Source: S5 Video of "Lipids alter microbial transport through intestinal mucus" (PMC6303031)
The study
The authors film fluorescent Escherichia coli in buffer and in mucus scraped from pig small intestine, with or without a model "fed state" intestinal medium (buffer, model bile, and soybean oil with its digestion products), and track how the bacteria move.

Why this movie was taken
It shows bacteria and lipid droplets together in mucus. E. coli MG1655 expressing GFP (green) were incubated for 30 min in fed state medium whose lipid was stained with BODIPY TR (red), and the mixture was added to mucus. The mucus itself is not described as stained here. Widefield fluorescence, single panel, 220 x 206 pixels. The methods describe overlaying green and red videos captured one after the other, so the two colours may not be simultaneous. Caption: 20 s, 40x; a related figure says 20x. The file has 186 frames, while capture is given as 30 frames per second, so the frame interval is unsure. No clock or scale bar is visible.

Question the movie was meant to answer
How do the bacteria move in mucus containing lipid droplets, and how do they behave near the droplets compared with elsewhere?

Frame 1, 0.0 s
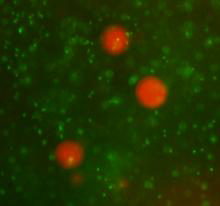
The system is a small piece of the fed gut: motile E. coli carrying GFP, oil droplets marked by BODIPY TR, and pig intestinal mucus, a hydrated mucin gel unstained here. E. coli normally swims by bundling its rotating flagella for runs, broken by tumbles that pick a new direction. In mucus, the polymer mesh can slow or trap cells, and bile and lipid digestion products may alter both the gel and the bacterial surface. The droplets add oil-water interfaces, where a cell could adsorb, be deflected, or simply pass by. The experiment tests which of these happens, and whether cells near droplets move differently from those in open mucus.

At the start, bacteria are spread singly and in loose groups through the depth of the gel, some sharp and many blurred by defocus, with a denser population to one side of the droplets. Three large, round droplets are intact, with at least two smaller or out-of-focus ones nearby. GFP spots overlap two large droplets clearly, and several sit at the edge of the uppermost one; these cells may be attached, but widefield imaging cannot exclude cells lying above or below. Most bacteria are away from lipid. A single frame cannot show which cells are swimming, jiggling or stuck.

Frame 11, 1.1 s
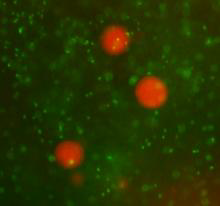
Most bacteria are being held nearly in place, probably by the mucin mesh: many recognisable cells and groups keep their positions or shift only slightly. A freely swimming E. coli typically covers many body lengths in a second, so this population is not swimming freely, though the uncertain frame interval rules out a speed estimate. In earlier work, pig intestinal mucus roughly halved the median speed of E. coli relative to buffer (PMC6030187). The stationary groups also argue against bulk flow.

Some cells do move. In the mucus between the middle and lower large droplets, a bright, blurred patch fades into a few fainter spots, probably as cells reorient or leave focus. At the middle droplet, a blurred GFP spot slides from the upper side flank inward over the oil's face, while a sharper cell in the mucus just beyond the upper rim edges toward the droplet. The first could be on the interface or in gel above or below it.

Cells overlapping the uppermost droplet keep their arrangement, which fits attachment but also trapping in gel above or below it. The GFP spot on the lower droplet shifts slightly toward the droplet's edge and sharpens without leaving, so it is not rigidly fixed. Movement and stillness therefore both occur near lipid, as they do in open mucus.

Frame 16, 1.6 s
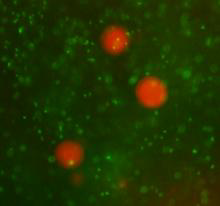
Bacteria remain confined, but many still move within small spaces. In open mucus away from lipid, small groups rearrange without dispersing: a slanted cluster near the small droplets becomes a flatter pair, and several elongated GFP patches turn rounder in place. This fits cells pivoting or wriggling against the mucin mesh, through flagellar activity or Brownian motion, though tilting and focus changes could look similar.

The clearest movement near lipid is at the middle droplet, where a faint, blurred GFP spot drifts over several successive frames from the upper side flank toward the top, staying within the droplet's outline. The droplet itself barely moves. The cell could be sliding along the oil-water interface or crossing the mucus above or below it; its blur puts it out of the focal plane.

By contrast, spots on the uppermost droplet keep their arrangement, and the one on the lower droplet now holds still. Overlap with lipid therefore does not mean uniform immobility, and neither capture nor repulsion by the droplets is evident.

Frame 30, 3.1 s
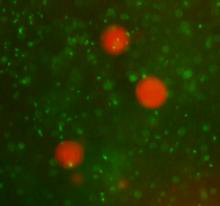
Two bacteria converge at the middle droplet's upper rim, one from over the oil and one from the mucus. The faint GFP spot that was over the oil continues across the outline, while a sharper cell drifts in from just beyond the rim, and the two run together beside the bright, blurred neighbour. The first cell was not firmly captured: its path cuts outward instead of following the rim. That fits passage through mucus above or below the oil, but it could also have slid along the curved interface and still be touching the edge.

At the lower droplet, another small cell moves steadily in beneath a stationary vertical pair and reaches the upper rim, while the GFP spot near the underside barely moves.

Away from large droplets, bacteria keep rearranging locally. Near the small droplets, the flattened pair swings steadily until its members lie almost at right angles to their earlier line, and another pair in the open mucus gradually separates. Several blurred cells shift while neighbours hold still, so uniform flow cannot explain this; weak swimming, Brownian motion and uneven gel confinement are all possible.

The uppermost droplet's spots keep their arrangement, so behaviour at lipid remains as mixed as in open mucus.

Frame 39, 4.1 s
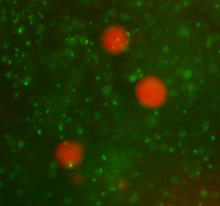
The bacteria that met at the middle droplet are not held at the oil surface. Their merged GFP spot moves off the upper rim into the mucus beside a blurred neighbour that stays nearly put, then resolves into two, with the lower one still close to the rim. Because two cells converged here, this is most likely the same two cells sliding apart, though the merged image hides which one leads. On the droplet's far flank, another blurred cell drifts slowly and steadily outward, opening a small gap. The droplet barely moves and the cells leave in different directions, so droplet motion or uniform flow is unlikely.

Contact with lipid, if it occurred, was therefore reversible here, but two small departures do not show repulsion.

The uppermost droplet's group also changes. The sharp spot toward one lower side fades sharply while a blurred patch appears over the opposite lower flank; one cell may have slid across or sunk from focus as another came into view. The spots near its centre and at its rim stay. At the lower droplet, the cell that had reached the upper rim edges along it.

Confined movement also continues in open mucus: one blurred cell shifts while a nearby sharp cell hardly moves, and a close pair near the small droplets spreads apart.

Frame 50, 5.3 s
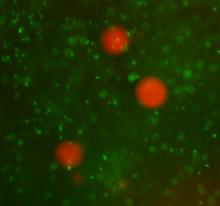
One of the two bacteria beside the middle droplet now moves away while the other stays. The outer cell moves steadily into the mucus toward the uppermost droplet. The inner one stays near the rim and ends up merged in the image with the slow, blurred neighbour. On the far flank, the other departing cell keeps drifting outward, while two cells just beneath the droplet hardly move. Lipid proximity therefore neither pins nor drives off all cells; local gel mesh and each cell's own motility probably matter more.

At the lower droplet, a small cell moves along the upper rim at an even pace, passing the stationary vertical pair just outside. Its course is straight while the oil's edge is curved, so it is probably swimming through gel across the rim instead of being steered by the surface. On the opposite side, the sharp GFP spot creeps outward until it sits on the rim and leaves a blurred spot behind over the oil. At least two cells were therefore overlapping here, and only one is leaving.

Open mucus shows the same mixture. A blurred cell moves away from a sharper partner that stays put, and another drifts beside a nearly stationary pair, again arguing against uniform flow. The uppermost droplet's spots keep their places, consistent with adhesion or trapping.

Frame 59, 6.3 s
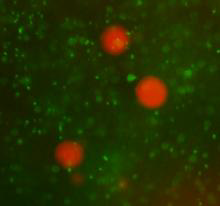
The uppermost droplet now shows that overlap with lipid does not mean all its bacteria are immobilised. A blurred GFP patch moves steadily inward from the droplet's flank until it lies over the oil near the centre, while sharper spots on the rim hold their places. This cell could be sliding along the curved oil-water interface or moving through mucus above or below it; its neighbours may be adherent or more tightly trapped.

At the middle droplet, the cell that had stayed near the rim pulls away and closes up against its brighter neighbour, opening a gap. The cell that left earlier continues steadily through the mucus toward the uppermost droplet. At the lower droplet, the departing cell creeps just outside the outline while the blurred spot left over the oil holds still, and the small cell at the upper rim keeps its straight course past the top.

Cells thus move both over and away from lipid, with no common direction, while others stay. Straight, independent courses favour slow swimming for the travellers, with uneven gel confinement for the rest, better than general attraction or repulsion.

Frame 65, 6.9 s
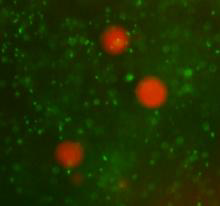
The bacteria beside the middle droplet move closer together rather than returning to the oil. The inner cell, which had made the pair look pointed toward the droplet, draws in until the two GFP signals merge into one nearly round spot, slightly farther from the rim. One cell may be sliding over or under the other, or turning end-on; overlap in projection does not show adhesion between them.

Departure from one droplet does not mean avoidance of lipid: the cell between the two upper droplets, probably the earlier leaver, keeps moving steadily toward the uppermost droplet and now lies close to its lower flank. The patch over that droplet's centre has stopped advancing, and its rim cells hold still, so movement there is intermittent. The lower droplet's former rim cell creeps a little farther out.

In open mucus, one blurred cell drifts past nearly stationary neighbours, so patchy gel confinement with weak swimming or Brownian motion still fits best.

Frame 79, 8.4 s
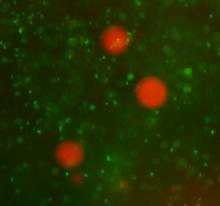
A bacterium reaches one oil droplet soon after moving away from another. The cell that left the middle droplet's rim, which can be followed without a break through the mucus, moves steadily inward and along the uppermost droplet's lower flank until it sits at the rim beside cells already there. Its steady course across the gap between droplets favours swimming over random jostling. It may be touching the oil-water interface, but a few frames at the rim do not show adhesion. Another cell skirts the same droplet's underside, speeding up without visibly attaching.

The merged pair beside the middle droplet stretches and then releases a small, sharper spot into the mucus alongside that droplet. This supports two overlapping cells and shows that their closeness was temporary.

In open mucus, a cell below the middle droplet travels steadily away and sharpens, while others drift in different directions or stay put. The droplets hardly move, so bulk flow is unlikely; slow swimming in patchy gel is probable for the travellers, with no clear attraction to lipid.

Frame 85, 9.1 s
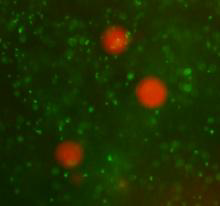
Bacteria near the oil mostly make small, local moves, and approaching a droplet does not visibly lead to capture. Under the uppermost droplet, a faint cell edges sideways and up until it sits just below the rim. A brighter neighbour near the lower flank shifts the same way but fades without clearly closing on the oil, probably by changing depth or tilting. Beside the middle droplet, the small cell that had just been released edges farther from its bright neighbour while dimming, but comes no nearer the oil; it has probably changed depth.

Spots over the uppermost droplet and along its side rim keep nearly the same arrangement. Their persistence fits adhesion or local trapping.

Farther out, the lower of two bright, blurred cells inches toward its nearly stationary partner. A faint patch between the upper droplets and these cells lengthens, perhaps as an overlapping cell separates. Such small, differently directed shifts favour weak motility or Brownian motion in patchy gel over bulk flow.

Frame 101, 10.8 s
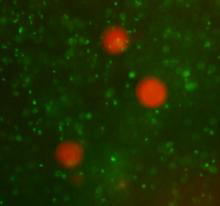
The mucus lets bacteria travel up to both upper droplets while others there stay almost fixed. A small GFP-labelled cell on the middle droplet's far flank moves steadily toward its underside, brighter later, and ends near the rim. Its path is nearly straight instead of curving with the oil surface, so it is probably passing through adjacent gel rather than sliding along the interface. The two cells just beneath the droplet still hold their places, perhaps trapped or loosely attached.

At the uppermost droplet, the cell that had waited just below the rim moves steadily inward, crosses the outline and joins the spots lower over the oil. It could be moving on the interface or through gel above or below it. Meanwhile the bright rim group thins, so some of those cells, stable until now, have shifted, tilted or left focus, which weakens the case for firm adhesion.

Below the lower droplet, two cells draw together. In open mucus, individual cells drift in different directions, and the lower of the two bright, blurred cells stretches sideways, away from the oil. Slow swimming or Brownian motion in patchy gel still explains this best.

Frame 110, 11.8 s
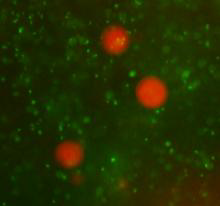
Bacteria move close to the oil without being visibly caught. The cell approaching the middle droplet's underside continues toward a stationary neighbour, keeping a small gap from the rim as it dims. Its course is still straight, running alongside the oil at a tangent, so the even gap does not show that the surface is steering it, nor is there evidence of adsorption.

Over the uppermost droplet, the GFP spots regroup into a tighter cluster toward one side, while the spot near the lower rim fades. These cells are therefore not rigidly fixed; they may shift on the interface or in gel above or below it. Beside this droplet, another cell creeps inward but blurs, so it is also changing depth.

In lower mucus, one cell advances steadily toward the lower droplet while another travels the opposite way, below the small droplets. Opposed, steady paths among still neighbours favour slow swimming in patchy gel over flow.

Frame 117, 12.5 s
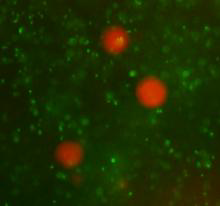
The cell skirting the middle droplet's underside completes its approach to the stationary neighbour: its GFP spot closes steadily along the same straight line while the neighbour barely shifts, until the two nearly merge. One cell moving while the other stays put suggests local trapping or loose attachment of the neighbour, not a shared current. The moving cell passes close beside the oil without bending toward it, so neither guidance by the curved surface nor adsorption is shown.

Over the uppermost droplet, the clustered bacteria draw into a narrower patch, probably by sliding over one another or tilting; they remain mobile within a small area without leaving the oil's outline.

Near the lower droplet, the approaching cell keeps advancing toward the underside but has not reached it, while the cell below the small droplets continues the opposite way. Both hold their headings from the previous interval, which favours slow swimming over purely random jostling for these two. On the far side of the middle droplet, an elongated blurred patch resolves into separate spots, probably overlapping cells moving apart or changing depth.

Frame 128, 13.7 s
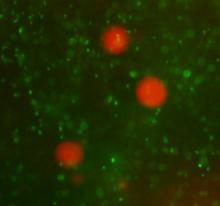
Lipid contact and gel confinement still leave bacteria free to turn. The two cells that had come together beneath the middle droplet pivot: their paired GFP spots first lie along the rim, then swing until the pair points away from the oil, one end staying close to it. This could be two cells touching or linked through local gel, one anchored while the other swings, or one sliding past the other. It argues against both lying flat on the oil.

Over the uppermost droplet, the patch narrows, then resolves into a line with a sharp spot at one end, so those cells realign while staying within its outline.

The cell approaching the lower droplet now reaches its underside and overlaps the rim, but cannot yet be called attached. The cell below the small droplets keeps its opposite heading, strengthening the case for slow swimming in both. Elsewhere, a blurred cell beside the middle droplet brightens almost in place, probably through a depth change.

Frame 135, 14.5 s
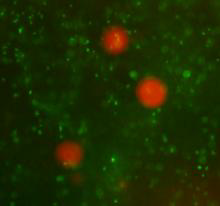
Bacteria near the oil keep trading places over short distances, showing that contact or close confinement there does not stop movement. At the lower droplet, a GFP-labelled cell on the side of the underside rim moves inward, mostly late in the interval, until it lies within the oil's outline near another spot. It could be sliding along the interface or swimming in gel above or below it.

Beneath the middle droplet, the pivoting pair comes apart: one cell stays at the rim while its partner moves sideways into the mucus, opening a gap. Any link between them was therefore brief, and the rim cell remains the better candidate for attachment or trapping.

The line of cells over the uppermost droplet tilts slightly but stays put, while a cell below that droplet drifts away from it and brightens. The cell below the small droplets holds its heading, supporting slow swimming. Many others barely move, so patchy confinement still fits.

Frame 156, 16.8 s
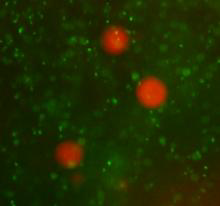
A bacterium passes across the lower droplet's underside instead of being captured. The GFP spot that had entered the outline runs together with the blurred spot already there, and a spot then emerges on the other side, on the same line and at about the same pace, reaching the far rim. The merging hides identity for a few frames, but this is probably one cell swimming over or under the oil while the resident stays. On that droplet's upper side, one blurred cell separates from an elongated patch and moves steadily to the rim while the rest of the patch stays behind.

At the middle droplet, the partner that had swung away from the rim cell now drifts back toward the oil and along the underside, and a small cell appears at the upper rim beside the persistent blurred one, probably from another depth. Below, a long GFP patch resolves into two cells. One stays nearly put, probably trapped, while the smaller one heads steadily toward the oil and joins the blurred cell beneath the droplet, without reaching the rim. Another faint cell moves down along the same droplet's far flank.

The line of cells over the uppermost droplet breaks up: a sharp spot shifts toward the top rim and a lower spot fades, so these cells are mobile but remain within its outline.

Several cells approach lipid here, but the passage, earlier departures and many still neighbours argue against inferring attraction.

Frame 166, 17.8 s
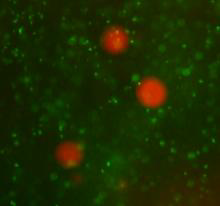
Bacteria next to the oil keep moving, and contact is not needed for their paths. At the lower droplet, the cell that emerged from the underside keeps its heading out into the mucus, while the resident spot holds its place. The blurred cell that had reached the upper rim moves steadily inward until it overlaps the lipid. It may be sliding on the interface or passing above or below it.

On the middle droplet's far flank, the faint cell continues down past the droplet. Its course is nearly straight and keeps well off the rim, so it gives no sign of guidance by the oil. Beneath the droplet, one cell creeps along the underside and stays close to the rim as it goes, making it a better candidate for a cell that follows the surface, though the distance covered is short. The two cells farther out merge into one rounder spot, by overlap or tilting. A cell on the upper rim sharpens almost in place, suggesting a depth change while trapped or attached. Spots over the uppermost droplet stay nearly put.

In open mucus, a tight patch resolves into separate cells and single cells drift in different directions. The same mixture near and away from oil supports patchy gel confinement, with at most loose or selective adhesion to lipid.

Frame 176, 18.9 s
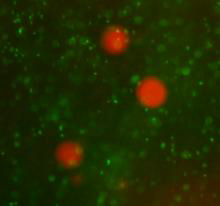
Oil remains accessible to slowly moving bacteria, and arrivals do not displace those already there. On the flank of the uppermost droplet, a small GFP-labelled cell that had sat just outside closes the gap steadily until it overlaps the rim. A second cell higher on that rim edges inward slightly, but one just beyond it stays put, so droplet movement or flow is unlikely. The spots over the oil keep their arrangement, consistent with adhesion or trapping.

The cell that had entered the lower droplet's outline creeps farther inward and is not released, while the underside spot barely shifts. Sliding along the interface remains possible, as does passage above or below it.

At the middle droplet, the sharp cell on the upper rim blurs almost in place, probably tilting or changing depth. Beneath it, one blurred patch dims into two faint spots beside a stationary rim cell. Open-mucus cells again drift in different directions among still neighbours, so these inward moves do not establish attraction to lipid.

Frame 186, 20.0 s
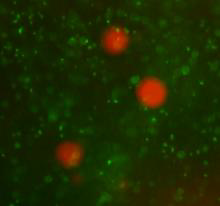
Bacteria at the oil keep shifting, but arrival at a rim still does not show lasting capture. The blurred cell that had entered the lower droplet's outline moves farther in, toward the nearly stationary underside spot, until the two GFP signals run together. It could be sliding over the interface or moving through gel above or below it.

The cell that had just reached the uppermost droplet's flank holds there at first, then fades late in the interval, while the spots near the top and centre largely keep their places. A small cell on the middle droplet's upper rim fades earlier, beside a blurred neighbour that stays put. Neither visibly swims away, so a change of depth or tilt is likely, and their loss does not prove detachment.

In open mucus, one cell beneath the lower droplet drifts away while its neighbour barely moves. The movie ends with the same mixture near and away from lipid: patchy confinement, weak motility or Brownian motion, and perhaps selective adhesion, without general attraction.

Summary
In this fed-gut model, a mucin gel probably limits how far GFP-expressing E. coli can move, and suspended oil droplets add surfaces they may touch. From 0 to 20 s the droplets stay intact and fixed. About three in ten tracked bacteria hardly move, including a vertical pair above the lower droplet, while the fastest quarter keep their headings and travel in nearly straight lines, in all directions. Random jostling does not give such persistence and flow would give one direction, so these are probably slow swimmers among trapped cells. Two cells converge at the middle droplet's rim by 3.1 s; one leaves and reaches the uppermost droplet by 8.4 s. Other cells pass alongside the lower droplet's upper rim (3.1-6.6 s) and the middle droplet's underside (9-12.5 s), where a pair forms, pivots and separates by 14.5 s. One cell enters the lower droplet's outline at 13.7 s and probably emerges on the other side by 16.8 s. Cells over the uppermost droplet are present throughout but rearrange and are joined by newcomers. No sustained accumulation at, or general avoidance of, lipid is visible.

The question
The movie answers partly. Bacteria in this mucus mostly stay near one spot or make short, independent moves. Near oil they do the same: over about 1 s, tracked cells at or over droplets moved as far as cells elsewhere (30 and 331 tracks, no detectable difference). Departures (3.1-5.3 s), arrivals (8.4 and 18.9 s), a probable passage across (13.7-16.8 s) and persistence over the uppermost and lower droplets all occur, so lipid neither immobilises nor excludes every cell, and I see no clear attraction. In the paper's companion movie of fed-state bacteria in buffer without mucus, far fewer cells are nearly still (8% against 29%), which points to mucus, not lipid, as the main restraint; other work also found E. coli slower in pig mucus than in buffer (PMC6030187). The movie does not show whether overlapping cells touch the oil, because widefield imaging mixes depths. Absolute speeds remain unknown because the frame interval and scale are unsure, and possible sequential capture weakens links between cell and droplet motion. There is no lipid-free mucus comparison here.

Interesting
1. The droplets differ in bacterial overlap. The uppermost keeps spots near its centre, the lower keeps one blurred spot near its underside from about 5 s while others pass, and the middle shows few over its face. Surface chemistry or adsorbed bile could differ, but so could depth or masking by bright oil. The difference is moderately sure, its cause unsure. Simultaneous two-colour confocal stacks of many droplets, with varied bile, would test it.

2. A blurred cell, or close group, beside the middle droplet can be followed from 0 to 20 s. It wanders around a small loop, less than half the droplet's width across, and ends where it began, while others come and go. It may be tethered by flagella or fimbriae, or caged in gel; bacteria in cervical mucus were also seen trapped in place as if tethered by their flagella (PMC6609767). Flagella labelling and fliC or fimH mutants could separate these.

3. Cells pass beside or across droplets along straight lines, at 3.1-6.6, 9-12.5 and 13.7-16.8 s, without visibly bending, and the crossing cell keeps its pace. Because E. coli swimming beside surfaces typically curves (PMC4438609), these cells are probably in gel off the interface. One slow cell hugging the middle droplet's underside from about 16 s may be an exception. Three-dimensional tracking of motile and motA cells, with inert beads mapping the gel, would test this.

